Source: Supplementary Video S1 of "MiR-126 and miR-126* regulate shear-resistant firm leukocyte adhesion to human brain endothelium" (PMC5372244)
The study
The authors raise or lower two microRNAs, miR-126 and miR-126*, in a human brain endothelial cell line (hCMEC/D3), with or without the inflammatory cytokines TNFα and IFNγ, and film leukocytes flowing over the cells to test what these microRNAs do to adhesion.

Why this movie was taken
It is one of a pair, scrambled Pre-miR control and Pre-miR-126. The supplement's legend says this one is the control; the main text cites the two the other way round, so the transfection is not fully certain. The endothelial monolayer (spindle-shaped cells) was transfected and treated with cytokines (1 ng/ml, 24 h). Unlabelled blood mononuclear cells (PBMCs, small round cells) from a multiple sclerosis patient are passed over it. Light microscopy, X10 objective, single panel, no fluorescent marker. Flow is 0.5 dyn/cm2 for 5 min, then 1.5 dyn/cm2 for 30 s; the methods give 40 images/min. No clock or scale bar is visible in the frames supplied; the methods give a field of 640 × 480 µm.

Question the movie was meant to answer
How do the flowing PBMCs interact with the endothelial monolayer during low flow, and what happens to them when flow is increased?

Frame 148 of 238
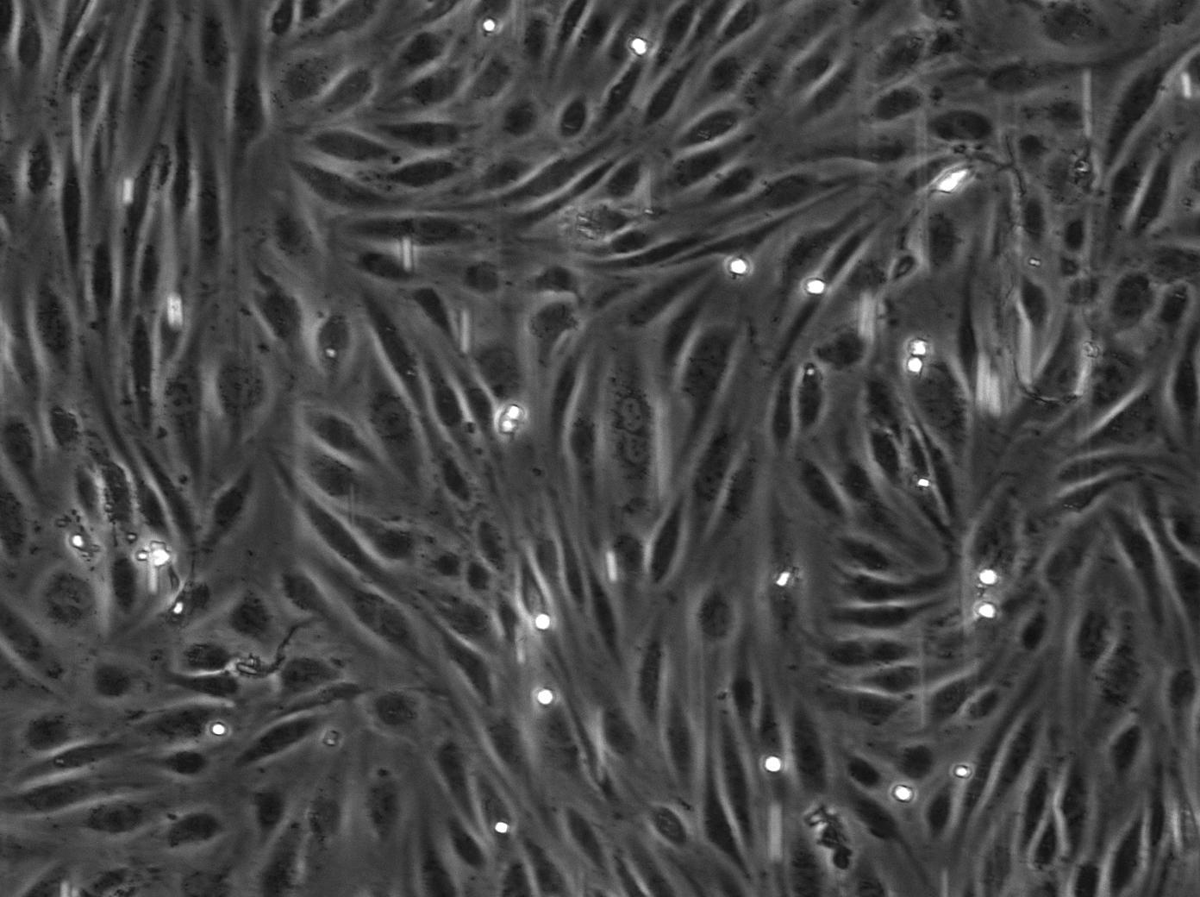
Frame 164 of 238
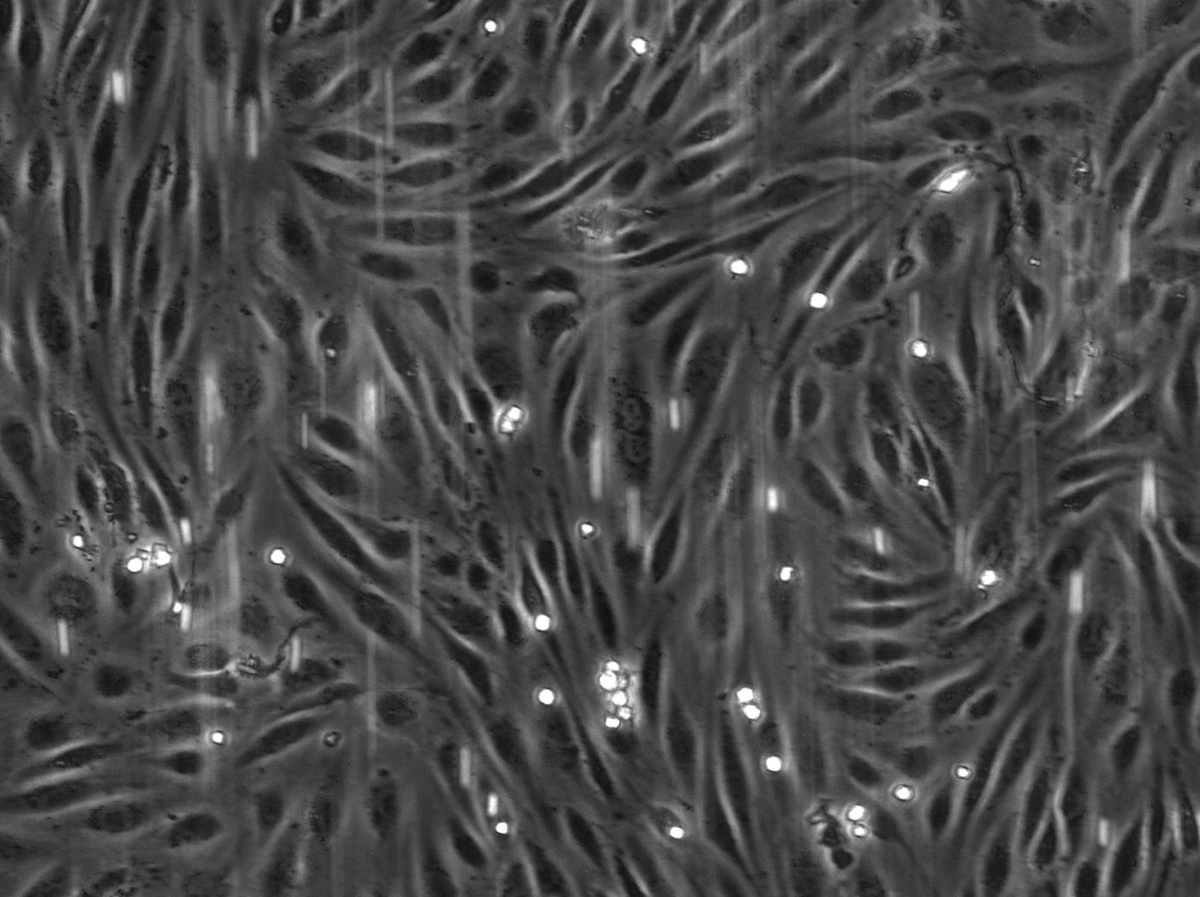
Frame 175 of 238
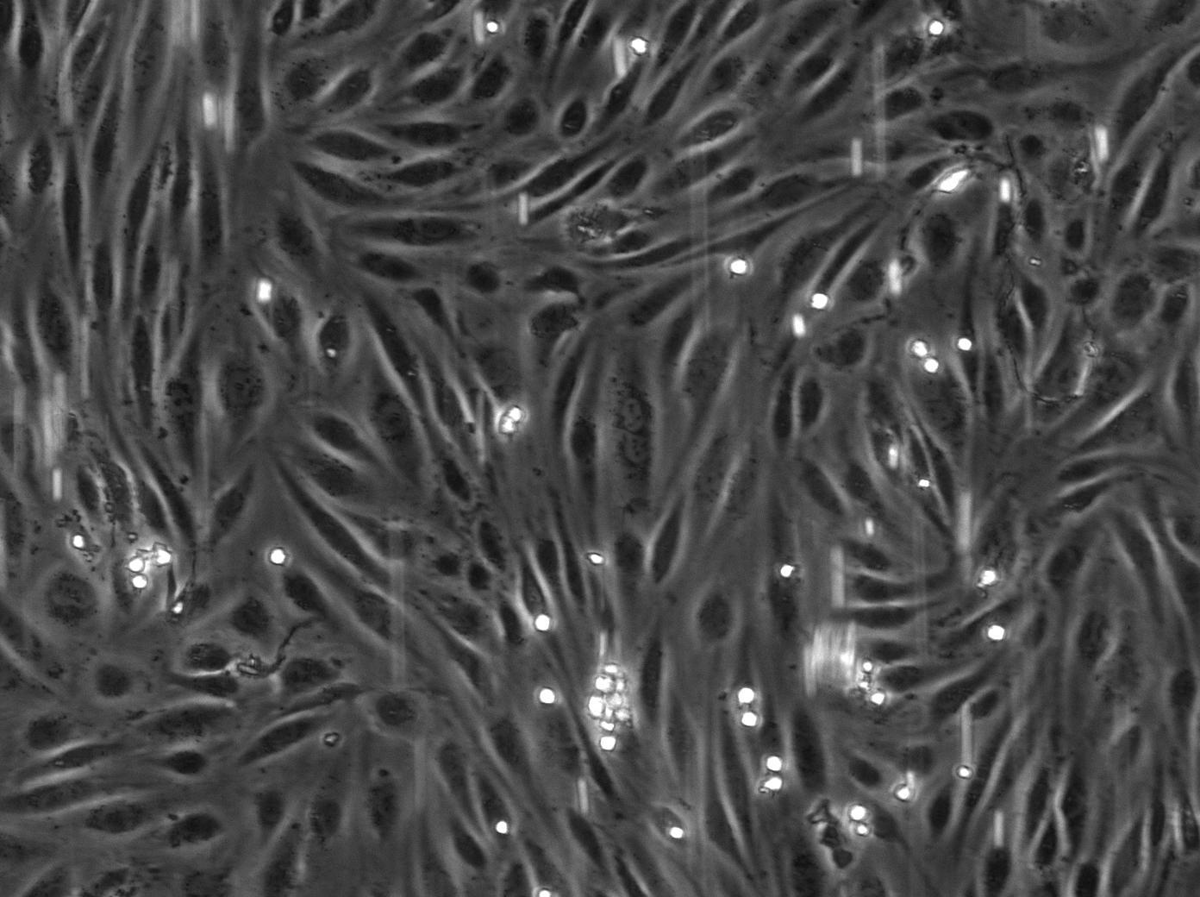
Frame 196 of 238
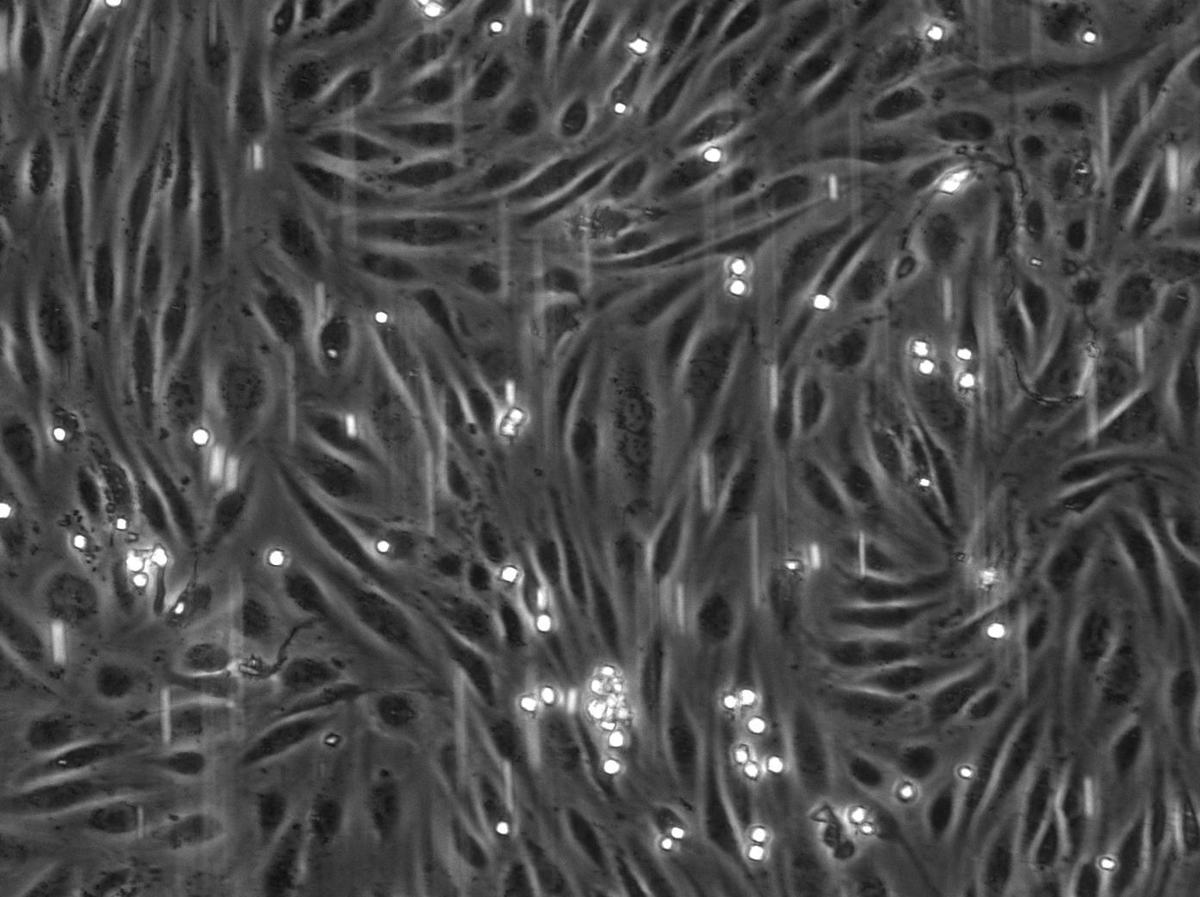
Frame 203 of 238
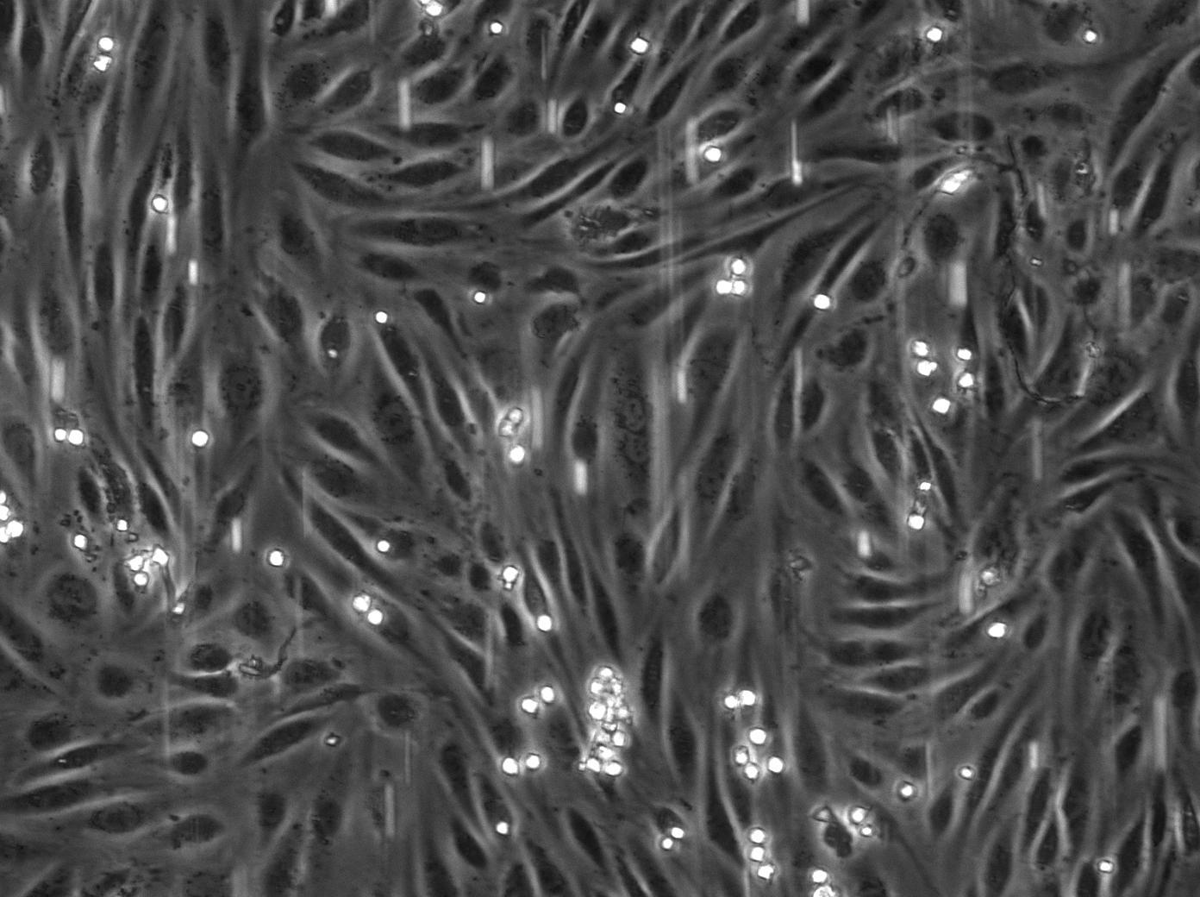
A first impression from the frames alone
An arrested PBMC creeps against the flow, then turns from a bright sphere to a flat, dark body. Seen: after landing near frame 148 this cell moves about 8-9 µm, mainly upstream, over about 75 s, dims from about frame 190, and is flat, irregular and dark-edged by frame 203. Drag cannot push a cell upstream, so active crawling is the likely cause. Established: CD4+ T cells can crawl upstream on ICAM-1 through LFA-1 (PMC6527389). Inference: this cell may have gone from arrest to crawling to spreading, or the start of passage beneath the sheet, in under 90 s at low shear. It is one cell, and neither its subset nor the molecules are labelled.

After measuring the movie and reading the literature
One immune cell crawls upstream, then turns dark
In the flow movie, one blood immune cell that stuck to brain-vessel cells crept about 8 µm, mostly against the flow, then within about 15 s turned from a bright bead into a flat, dark, still-moving cell, as immune cells usually look when they pass beneath the vessel lining.

One cell does this: 1 of 87 newly arrived bright tracks in S1 moves upstream by more than 8 px, and 0 of 18 in S2. What follows is a well-seen single event, not a rate.

The cell lands at frame 148 on a spot that held only granules. It creeps up the image without jumps until frame 198. Corrected for neighbouring endothelium, which moves less than 1 px in y, it goes about 7.5 µm upstream and 2.4 µm sideways at about 6.5 µm/min. Flow direction was tested, not assumed: flowing cells shift mainly downward between frames and slipping cells go down. Drag and drift cannot explain the motion; active crawling can.

From about frame 190 the bright area shrinks. Between frames 194 and 204 a dark-edged part grows on the right as the bright part disappears. The flat body that remains changes shape, makes protrusions and moves about 6 µm sideways, which argues against a dead cell. In the same kind of assay phase-bright cells are read as above and phase-dark cells as beneath the endothelium. Passage beneath is my first choice, about 75%. It is not tested: there is no z-series or junction marker, and thin spreading on top remains possible.

Turning mostly dark is less rare than crawling: 3 of 87 tracks in S1 and 1 of 18 in S2, with several more dimming partly. The other three did not crawl far upstream, so crawling and darkening are not shown to be linked. S2 is a weak control, since its flow direction could not be established.

The first reader drew on CD4+ T cells and LFA-1. The paper instead says most adhered patient cells were CD8+ T cells, and Fig. S1C shows mostly CD8 and no visible CD4 signal. By base rate this is probably a CD8+ T cell, but neither subset nor integrin is known. Hence 'partly supported'.

The source paper counts stationary cells and describes strings; in the text, Fig. 3, Fig. S1 and legends I examined it does not report crawling or darkening. The behaviour is long known: PMC3560242 shows T cells crawling against flow on mouse brain endothelium, then phase-dark beneath; human T cells do similar things on HUVEC and crawl upstream on ICAM-1. Only the setting is new. Inferred: counts of bright round cells may miss cells already dark.

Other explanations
1. Extreme spreading on the upper surface without passage. For: not separable in one focal plane; in S1 and S2 about six cells dim or flatten only partly. Against: one-sided bright-to-dark handover in about 15 s, then flat motility. About 20-25%.
2. Death, lysis, or detachment uncovering old debris. Against: the ring-shaped body is new, to the right of the old granules, and moves and ruffles for another 30 frames. No viability dye. About 2%.
3. Drift or focus change. Against: drift under 1 px in y; neighbouring arrested cells stay bright. Under 1%.
4. Moved by the endothelial cell below. Against: adjacent endothelium moves far less. About 2%.
5. Flow in the other direction. Against; the weak bump at -400 px is unexplained. About 2%.
6. The flow step caused the darkening. Against: complete by frame 204, before 5 min at 43 images/min (frame 215), though at 40/min 5 min is frame 200; streak lengths show no step there, and dimming starts by frame 190. Unlikely.

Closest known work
Nearest: PMC3560242 (opened): T cells on mouse brain endothelium under flow crawl about 4 µm/min, preferentially against flow, before diapedesis; phase-bright cells above, phase-dark beneath. Same sequence, flow assay and 10X phase contrast; mouse cells, longer crawls. What is left as new: only the setting, a patient PBMC on hCMEC/D3 at 0.5 dyn/cm2, n = 1.
PMC6527389 (opened): human CD4+ T cells on HUVEC first migrate upstream, those going upstream transmigrate faster, LFA-1/ICAM-1 needed. Other endothelium, known subset.
PMC10204262 (opened): human Th1/Th1* cells and PBMCs on human brain barrier models; crawling and diapedesis; upstream crawling on ICAM-1. Human; not hCMEC/D3.
PMC10229608 (opened): naive mouse CD8+ OT-I T cells crawl on brain endothelium under flow, diapedesis rare; no upstream direction in the passages read.
PMC10651737 (opened): review; upstream migration not yet shown for monocytes on endothelium.
PMC13403075 (opened): human monocytes on HUVEC; phase-dark used as sign of passage.
PMC4888311 (opened): sister hCMEC/D3 adhesion counts.
PMC6460670 (opened): crawling and diapedesis categories, mouse.
PMC5810271 (not opened; abstract start): subendothelial crawling of T cells.

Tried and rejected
Drift, debris, focus, repeated frames, reversed flow, death and the flow step were examined as explanations.
Results that went against or weakened the reading: upstream crawl is 1 of 87 and 0 of 18; the other darkening cells did not crawl upstream far; S2 flow direction could not be found; the S1 correlation has a weak opposite bump; streak length did not show the step to 1.5 dyn/cm2, so flow timing is uncertain, and frame 235 shows unstreaked cells, perhaps a brief pause; two drift patches failed; automatic tracking of the dark body is noisy.
Replaced after checking Fig. S1: the CD4+ analogy.

